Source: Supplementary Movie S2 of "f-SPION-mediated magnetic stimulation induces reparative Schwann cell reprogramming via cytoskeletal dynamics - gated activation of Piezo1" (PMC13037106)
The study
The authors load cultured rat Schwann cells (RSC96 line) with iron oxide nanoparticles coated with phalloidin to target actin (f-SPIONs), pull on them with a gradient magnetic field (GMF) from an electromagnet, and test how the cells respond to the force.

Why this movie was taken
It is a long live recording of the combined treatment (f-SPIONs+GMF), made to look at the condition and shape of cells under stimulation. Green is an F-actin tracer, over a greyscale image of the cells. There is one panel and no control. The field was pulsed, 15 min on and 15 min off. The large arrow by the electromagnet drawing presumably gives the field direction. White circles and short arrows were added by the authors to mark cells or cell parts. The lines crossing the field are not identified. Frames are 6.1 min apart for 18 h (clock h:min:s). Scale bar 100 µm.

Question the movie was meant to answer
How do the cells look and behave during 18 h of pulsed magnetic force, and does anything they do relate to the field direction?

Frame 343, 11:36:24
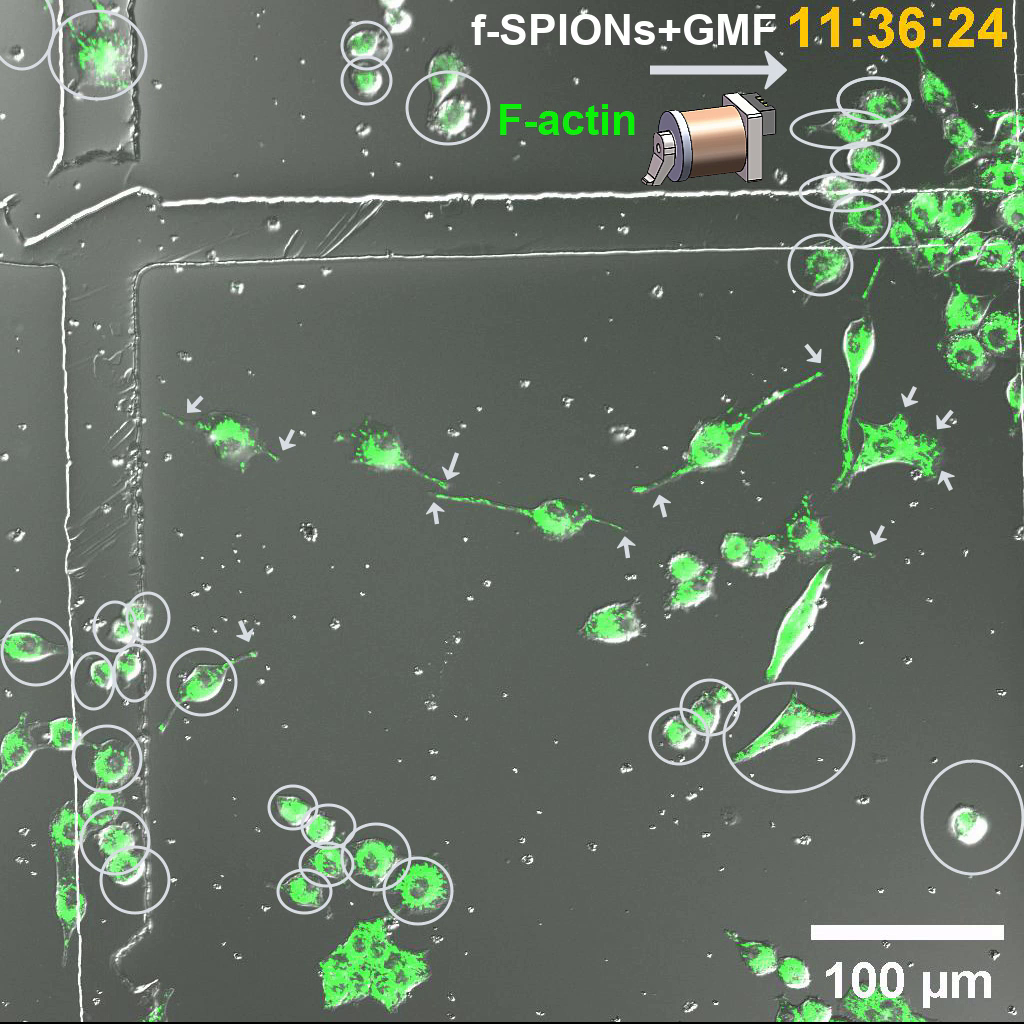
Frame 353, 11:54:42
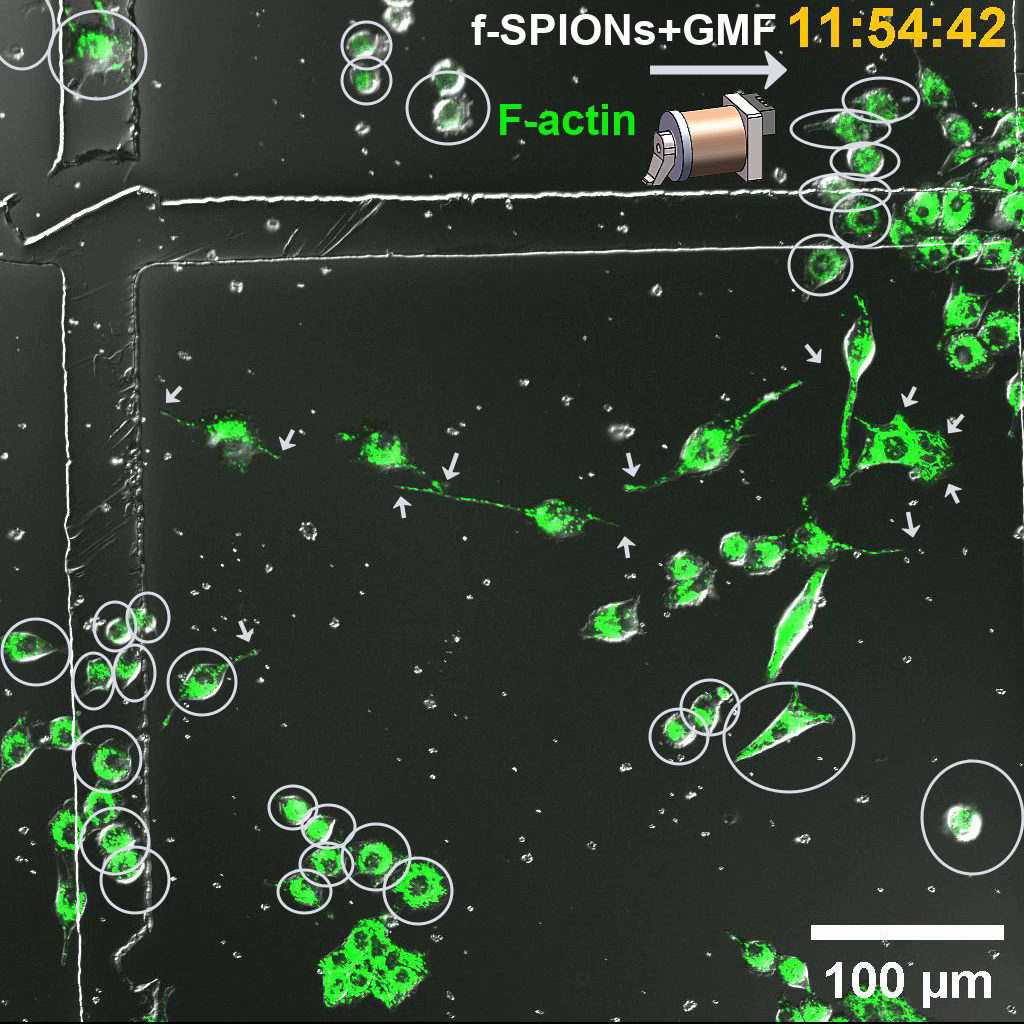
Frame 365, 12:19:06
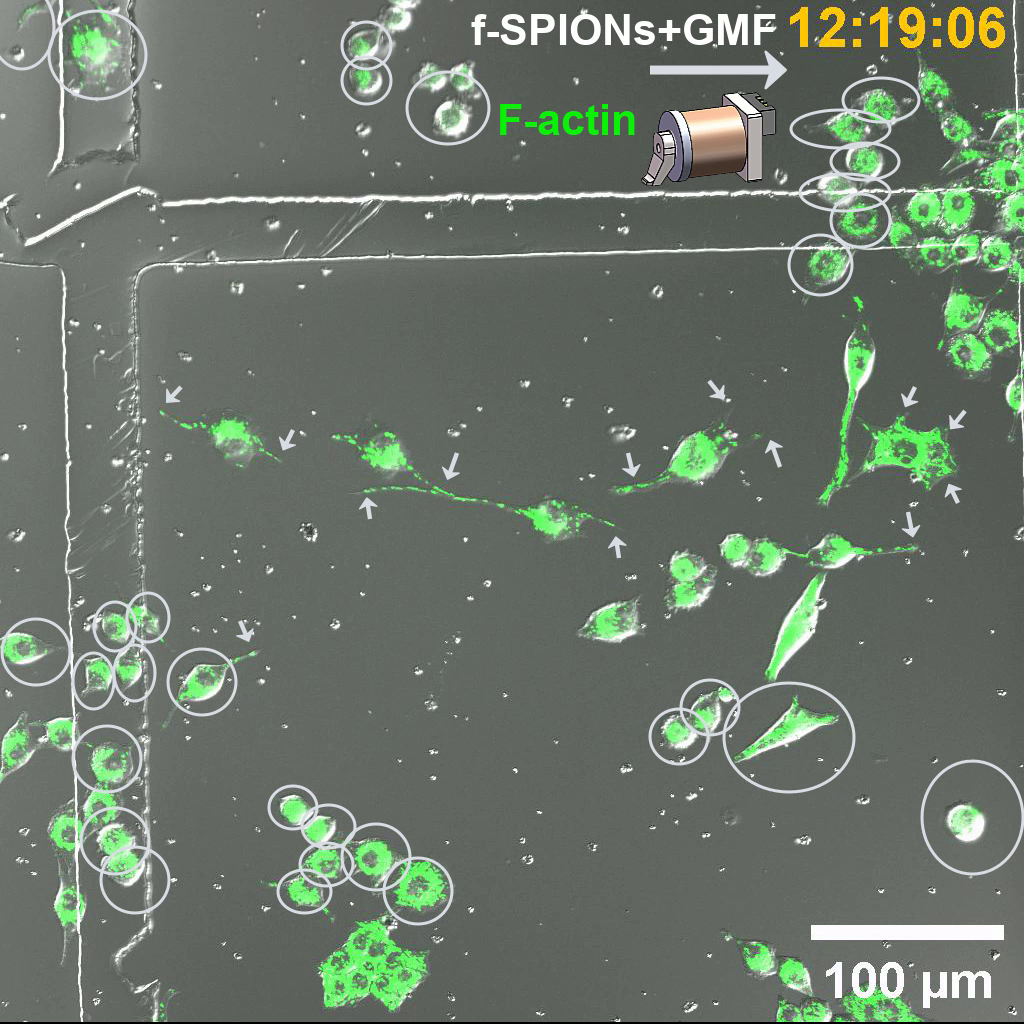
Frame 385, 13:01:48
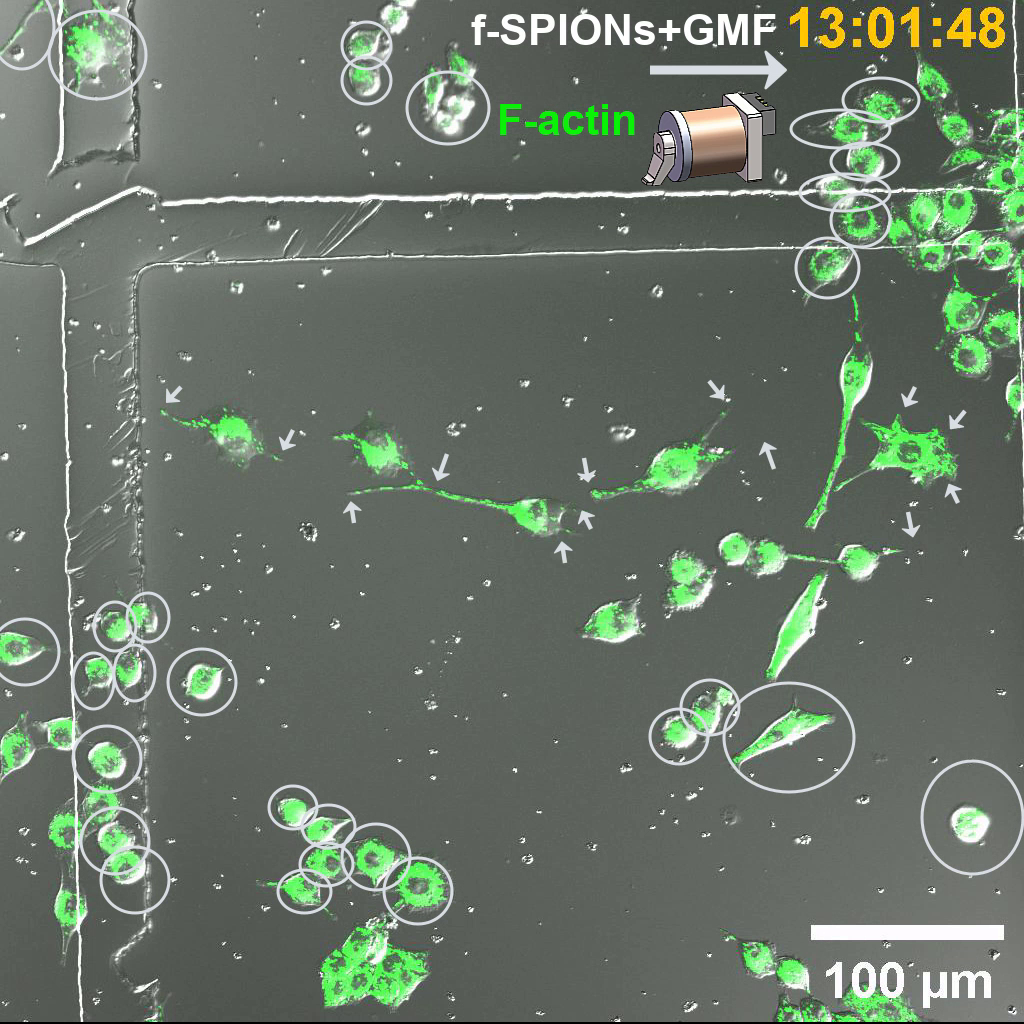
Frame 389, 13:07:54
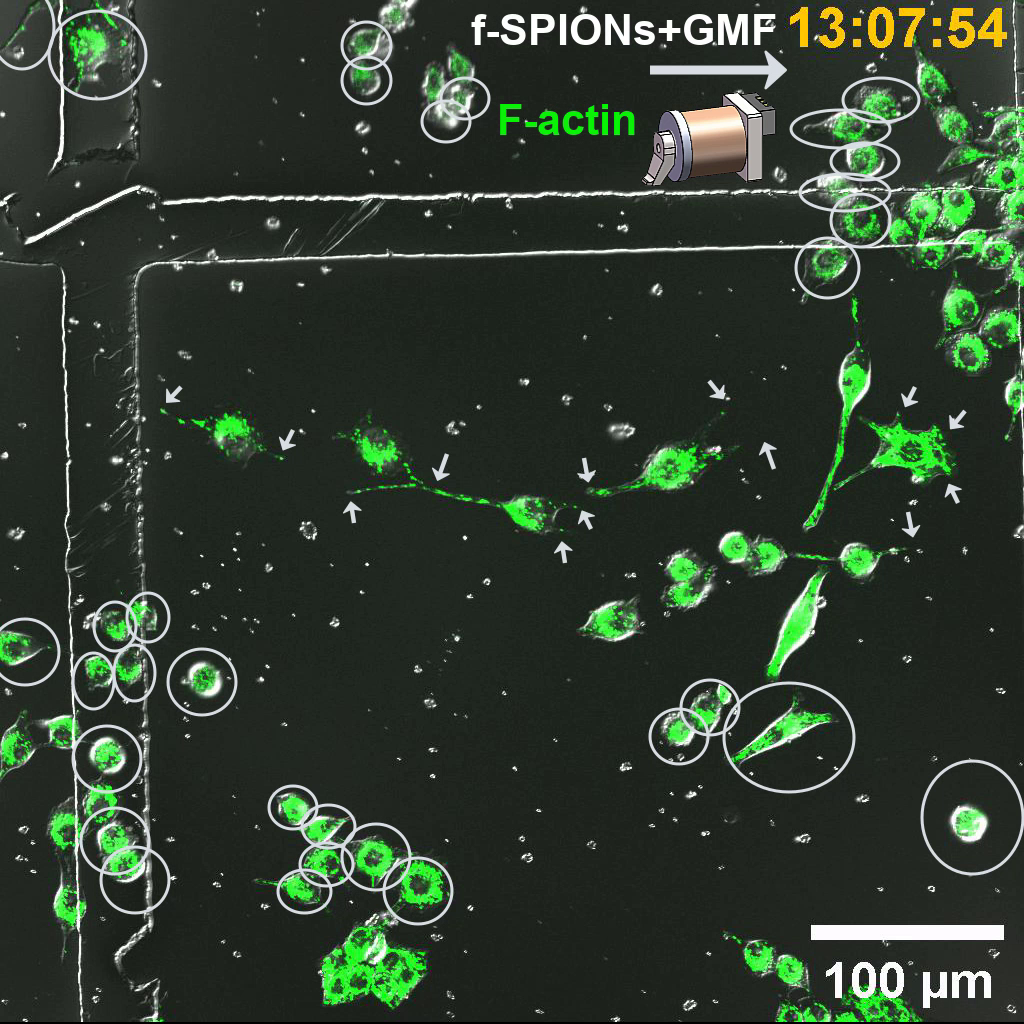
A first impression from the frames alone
Later division axes may lean along the field arrow, although the earlier ones look mixed. Seen (tallied from my notes, not measured angles): from about 11:12, pairs lie nearer along the arrow at 11:18, 11:36, 12:13, 13:32, 14:02, 15:22, 16:29, 16:47, 16:59 and 17:24. They lie nearer across it at 13:14, 15:09, 15:58 and at the left edge late on. That is about 10 to 4; the 13:01 upper-edge pair is left out as unclear. Before this the axes were mixed, with the two upper-ridge column mothers and the 9:16 upper-edge cell dividing across. Several later pairs are in the left strip, which runs across the arrow, so simple confinement along the strip would predict the opposite. Established: cortical actin, retraction-fibre force and neighbour contacts can orient spindles. Inference: a slow bias on the mitotic cortex could build up while crawling stays cell-specific. It is weak evidence, because the sample is small, neighbours are not independent and I chose the time split after looking.

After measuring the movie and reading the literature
Division axes show no detectable lean along field
When the angles of 31 cell divisions in this one movie are measured, the 16 later ones cover the same range as the 15 earlier ones and show no detectable lean toward the magnetic-field direction.

The reader noticed that from about 11 h onward, pairs of new daughter cells seemed to lie along the magnetic-field arrow, about ten along to four across, whereas earlier divisions looked mixed. I went through the recording region by region, one image per time point for most regions (each is held for three file frames), and found 31 divisions whose axis could be read. All fourteen events in the reader's list are genuine divisions, and the named earlier transverse ones are too.

The late lean does not survive measurement. From the centroids of the two daughters at the first clearly two-lobed frame, the 16 later divisions average 40 degrees from the arrow and the 15 earlier ones 41; random axes would average 45. Counts below and above 45 degrees are 9:7 late and 7:8 early. Early and late do not differ (p=0.98), angle does not change with time (rho 0.02), and the most favourable time split does no better than shuffled data (p=0.97). The reader's own fourteen pairs are 8:6, because many are oblique and two called 'along' are about 50 degrees. Even 10:4 would arise often by chance (p=0.18; all).

The left strip adds little: its five pairs average 38 degrees, three nearer along and two nearer across. Mother shape predicts the division axis only loosely: the median difference is 30 degrees among 18 elongated mothers, with several near 90. Such exceptions are known in other cultured cells, where the last shape before full rounding predicts the spindle better.

Some results go the other way. All axes together lean slightly toward the arrow (p=0.21), and without six uncertain events this is p=0.06, with only one of twelve late axes beyond 60 degrees. Early and late remain alike in that subset (p=0.93). The measurement recovers plainly axial and plainly transverse divisions, but 15 events give 83% power for a strong bias and 39% for a weak one. So a weak constant lean, perhaps inherited from cell shape, stays possible. The decisive tests, field-free and particle-free controls and a rotated magnet, scored blind, cannot be run on this material, and no other movie records divisions over hours.

The paper uses this movie to show viability, mitosis and directed process extension. Its orientation index describes cell long axes; in the passages and legends I read it reports no division axes. The figure panels could not be displayed. Force can orient spindles elsewhere, so the idea was reasonable, but this movie gives it no support. I put a tally effect at about 85%.

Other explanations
(1) Slow field-driven bias of the mitotic cortex, building with time: about 3%. Against: no trend with time in 31 events (rho 0.02, p=0.91). Untested: no control. The Methods give 24 half-hour cycles over 12 h while the Movie S2 legend says 18 h of pulsing, so whether the field ran in the last 6 h is stated only by the legend. (2) A weak lean along the arrow at all times: about 10%. For: V test p=0.06 in the 25 clearest events; against: p=0.21 in all 31. It could come from shape: C1, C2 and B1 mothers were already long near the arrow and divided within 33, 15 and 3 deg of their own axis. (3) Local geometry sets each axis: a possible partial cause, compatible with the main reading. Mother v division difference: median 30 deg for aspect ratio >=1.3 (12 of 18 <45), 40 deg for all 31 (17 of 31 <45), so weak, with exceptions (R2 89, T1 87, S3 86 deg). Five strip pairs average 38 deg (3 <45, 2 >45), so the strip gives no clear steering. (4) Daughters turning after cleavage: C1 goes from about 10 deg at furrow to 30 deg in the next frame; with 6.1-min frames this blurs angles by perhaps 20 deg, and could hide a weak bias.

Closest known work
PMC12193269 (opened, passages), nearest: in HeLa and NIH/3T3 cells the last axis before full rounding predicts the spindle better than the interphase axis, and a subset misses the interphase axis. Same: mixed mother/division agreement. Differs: no magnet or Schwann cells. PMC3248423 (opened, passages): dynamic shear makes mitotic cells elongate and divide perpendicular to the force; a real force effect, different force. PMC4169662 (opened, passages): review; stretch rotates spindles toward the force, with cortical actin and retraction fibres as the proposed link, the mechanism the reader invoked. Abstract openings only: PMC5370190 (27 T static field orients spindles; far stronger and no particles), PMC7521479 and PMC4910015 (interphase axis transmitted to the spindle), PMC7555211 (magnetic-particle forces direct migration and neurite outgrowth). From memory, not opened: Tseng et al. 2012, nanoparticle forces biasing spindles. Nothing new is left to claim here.

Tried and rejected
Early/late split at 11:12; every other split with a permutation test; correlation with time; <45/>45 counts; the reader's own 14 pairs; exclusion of six uncertain events; five strip pairs alone; mother long axis 43-98 min before the furrow. None gives a late lean. Mother-axis masks are approximate in crowded cells. Close-ups of recentred uncertain events and of the clump could not be shown (picture limit); two left-strip/right-cluster pairs were read from text-rendered pixels. Ridge cells dividing across their own long axis (R2 89, R3 73 deg) looked interesting, but the third (R1) differs by only 24 deg, the three are adjacent, and missing the interphase axis is known.

